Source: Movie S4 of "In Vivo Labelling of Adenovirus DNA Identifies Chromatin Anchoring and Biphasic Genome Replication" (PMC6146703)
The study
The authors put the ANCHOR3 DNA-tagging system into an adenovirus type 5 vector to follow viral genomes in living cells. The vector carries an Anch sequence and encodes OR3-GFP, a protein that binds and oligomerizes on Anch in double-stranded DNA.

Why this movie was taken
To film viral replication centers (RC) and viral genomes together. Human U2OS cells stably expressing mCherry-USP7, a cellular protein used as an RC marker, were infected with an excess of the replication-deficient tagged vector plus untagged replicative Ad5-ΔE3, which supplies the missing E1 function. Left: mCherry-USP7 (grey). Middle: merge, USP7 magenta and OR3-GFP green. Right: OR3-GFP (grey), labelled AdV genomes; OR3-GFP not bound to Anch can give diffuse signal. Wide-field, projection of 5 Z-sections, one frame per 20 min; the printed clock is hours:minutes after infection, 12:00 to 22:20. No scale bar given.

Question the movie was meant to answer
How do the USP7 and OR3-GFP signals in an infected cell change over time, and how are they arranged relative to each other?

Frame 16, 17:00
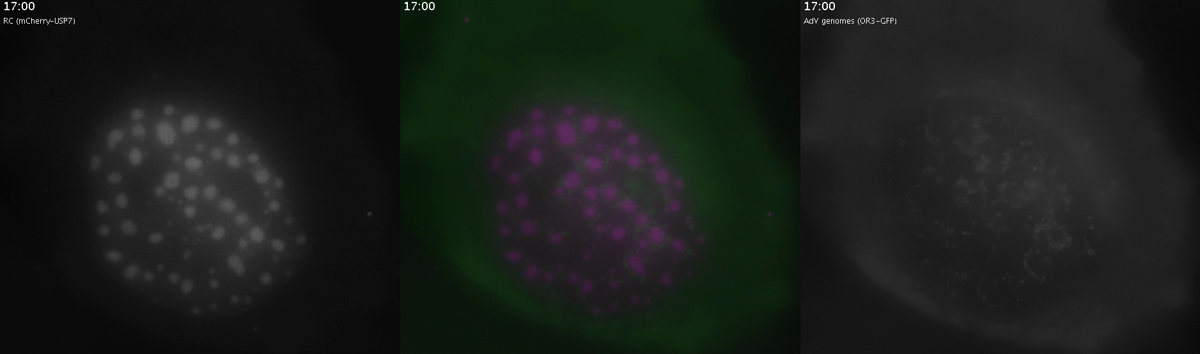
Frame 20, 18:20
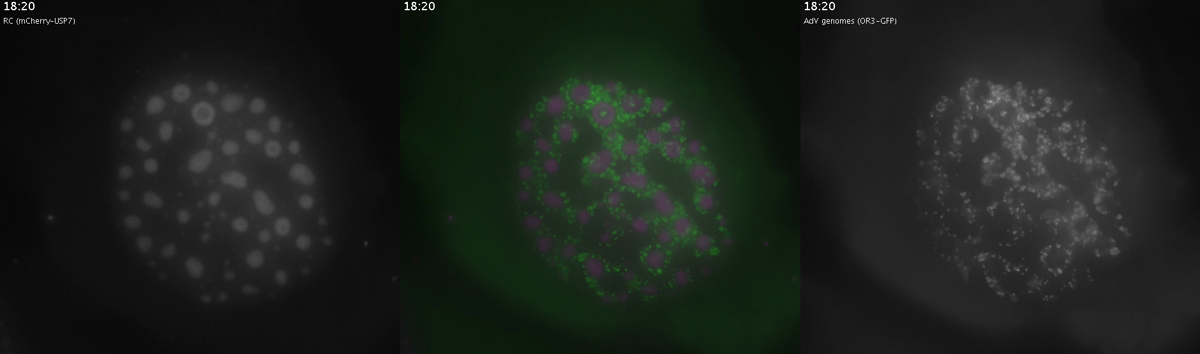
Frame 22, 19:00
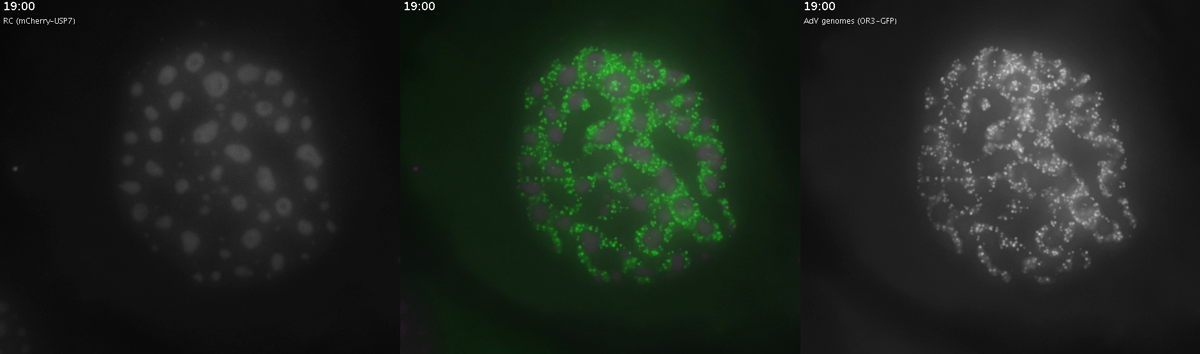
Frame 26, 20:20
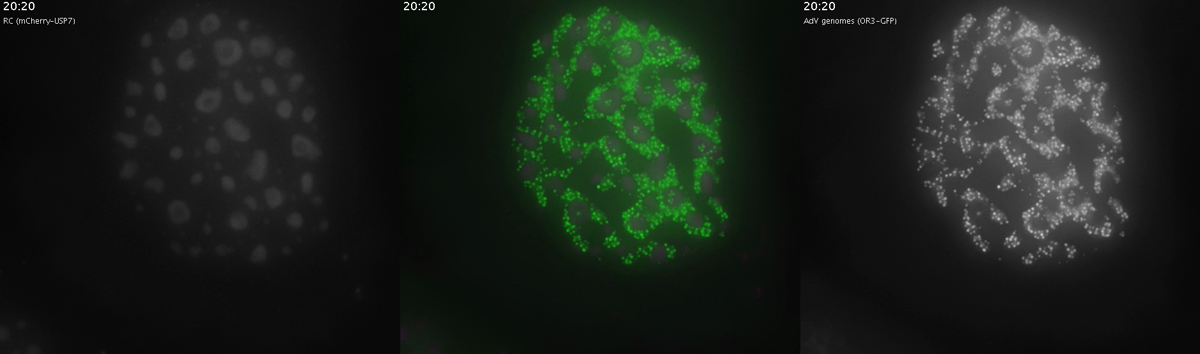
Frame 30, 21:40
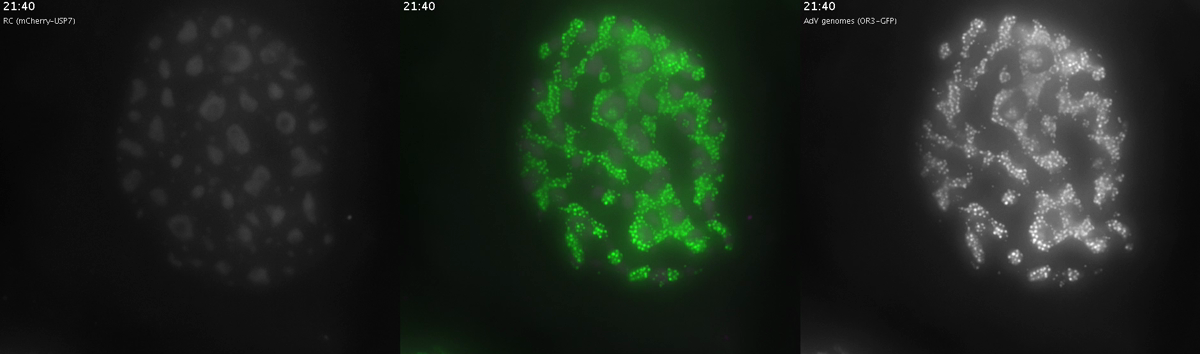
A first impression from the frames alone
Replication-center fusion slows just as labelled genomes coat the USP7 bodies. Seen: USP7 bodies fuse and round up from about 14:40 to 17:00. From about 18:20 they are ringed by beaded OR3-GFP genomes, and most then keep their relative places to 22:20 although they are large and lie close together. Inference: the layer of double-stranded genomes may act as a barrier that stops liquid-like centers from coalescing, much as particles stabilise droplets. A coat of products could thus fix the number of replication centers. Alternatives are fewer contacts in an enlarging nucleus, stiffening of the bodies or chromatin confinement.

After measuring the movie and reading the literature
Virus replication centres stop meeting, so merging slows
In the one adenovirus-infected nucleus filmed, virus-copying bodies stopped merging mainly because they stopped coming into contact as they moved less and the nucleus swelled, a change that began before most of the visible viral DNA coat, so the film does not support the coat as the cause but cannot exclude it.

Adenovirus copies its DNA in nuclear bodies that gather the cell protein USP7. The first reader saw these bodies merge, then stop as tagged genomes ringed them, and proposed that the ring blocks fusion. The decisive tests (replication inhibitor, photobleaching, fast 3D imaging, cells with few genomes) are not available here. Everything measured comes from one cell.

The slowing is real. Body number falls from 82 at 15:20 to 48 at 17:40 and then plateaus, at four thresholds. Tracked fusions fall from 24 in nine intervals to five in fourteen.

The coat is close in time but mostly later. When the count bottoms out at 17:20-17:40, beads cover 0.24-0.34 of the outline; coverage reaches 0.6-0.7 at 18:20-18:40. It had already tripled from 0.08 by 17:20, and untagged genomes are invisible, so a faint early coat is possible. In the one other cell plotted, the count is nearly flat before the genome burst (Fig. 7B).

What changed is how often bodies meet. Contacts fell from 67 in nine intervals to 16 in fourteen. Of these, 23/67 and 5/16 fused per interval; the late interval (0.11-0.59) is too wide to rule out a substantial barrier. With a looser contact limit the late rate is lower (5/56 v 23/131). New close approaches dropped from 26/225 to 0/81 at 17:20-18:00 and 3/230 later. From 14:40 to 21:00 mean gap changes match the measured shrinking, then swelling, of the array; random movement also halves. After 21:00 gaps open faster than swelling predicts. Why movement falls is untested, and a coat could contribute.

Shapes change too. Most early fusion products round up within 40-80 minutes; three bodies fused at 17:00-17:40 stay elongated for hours, while two others from 17:00 largely rounded. Stiffening, already shown for adenovirus centres by photobleaching, confinement or a jammed surface could each do this.

The source paper reports fusion, a stable population and later fragmentation, with a ten-cell mean, and proposes no barrier. Figures 4, 8 and 9 do not test one. A later study found that blocking replication impaired coalescence or fragmented centres, which does not favour a product coat as the brake.

Verdict: the slowing is real and published. The coat explanation is not supported, though not excluded. What is left is a one-cell count showing that contacts, more than fusion per contact, declined.

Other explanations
(1) Genome coat as a barrier. For: coverage starts rising at 17:20, the step in which close approaches stop (0/81, frames 17-19); beads fill the gaps; untagged Ad5-deltaE3 genomes are invisible and OR3-GFP may be limiting, so an earlier coat may be missed; a coat that holds bodies apart would look like contact loss. Against: no detectable fall in fusion per contact (5/16 v 23/67); 2 late fusions crossed strong beads (36.6 and 17.3); before the coat, GFP between fusing and non-fusing pairs did not differ (3.7 v 4.3, p = 0.31); in the other plotted cell the count is almost flat before the burst. About 0.12.
(2) Stiffening or ageing of the bodies. For: early fusion products mostly round up in 40-80 min, including one of 383 px, while 3 of 3 distinct bodies fused at 17:00-17:40 and followed for 2-3 h stay near 0.6-0.7 axis ratio, counted as frame 16 body 19 with frame 17 body 22, frame 17 body 14, and frame 17 body 26; published FRAP shows loss of fluidity. Against: 2 other frame-16 fusions reached 0.83-0.91, so the change is not uniform; no FRAP here; stiffening alone does not prevent contacts. Contributor, 0.4 (not exclusive). Fig. 7A panel d shows elongated bodies at 15 h, before the burst, in another cell.
(3) Chromatin or nucleolar confinement: also lowers movement and fixes shape; chromatin is unlabelled in this movie. Contributor, 0.3.
(4) Artefact of bleaching, projection, 20-min sampling or the cropped top: count plateau survives four thresholds and contact results several size limits. 0.05.

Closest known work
PMC6146703 (source, opened): nearest. Same fusion, stable number and later fragmentation, beside genome amplification. Left as new here: only the per-contact and approach-rate counts in one cell.
PMC8473285 (opened): live adenovirus DBP centres fuse like liquids and become less fluid by FRAP (recovery almost full at 16 hpi, almost none at 36 hpi). Differs: HFF cells, DBP marker, no coverage test, late centres coalesce into a mesh.
PMC11506174 (opened, passages): a replication inhibitor gave centre fragmentation or impaired coalescence, not the extra fusion a product-coat brake simply predicts; but the inhibitor also blocks growth.
PMC9147375 (opened, passages): cytomegalovirus centres lose roundness and mobility with DNA replication; suggests viral DNA as a mesh inside, not a surface coat.
PMC8613291 (not opened, search result): chromatin network retards nucleolar coalescence, modelling.
PMC8988007 (not opened, abstract in search result): telomere condensates kept apart by tethering coalesce when brought into contact; same logic.

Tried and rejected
Image registration timed out and was replaced by point-set registration of body centroids. A combined analysis timed out and was split. Automated merge/split counts are inflated late by hollow or angular bodies, so pair counts were used. The Mybbp1A movie was rejected as a replicate because USP7 is absent. My first report said swelling drives the contact loss; a check shows scale change accounts for the mean gap change at frames 9-27 but not at 28-31, and that reduced random movement is also needed, so the claim was narrowed. Searches found no viral case of coat-limited coalescence.

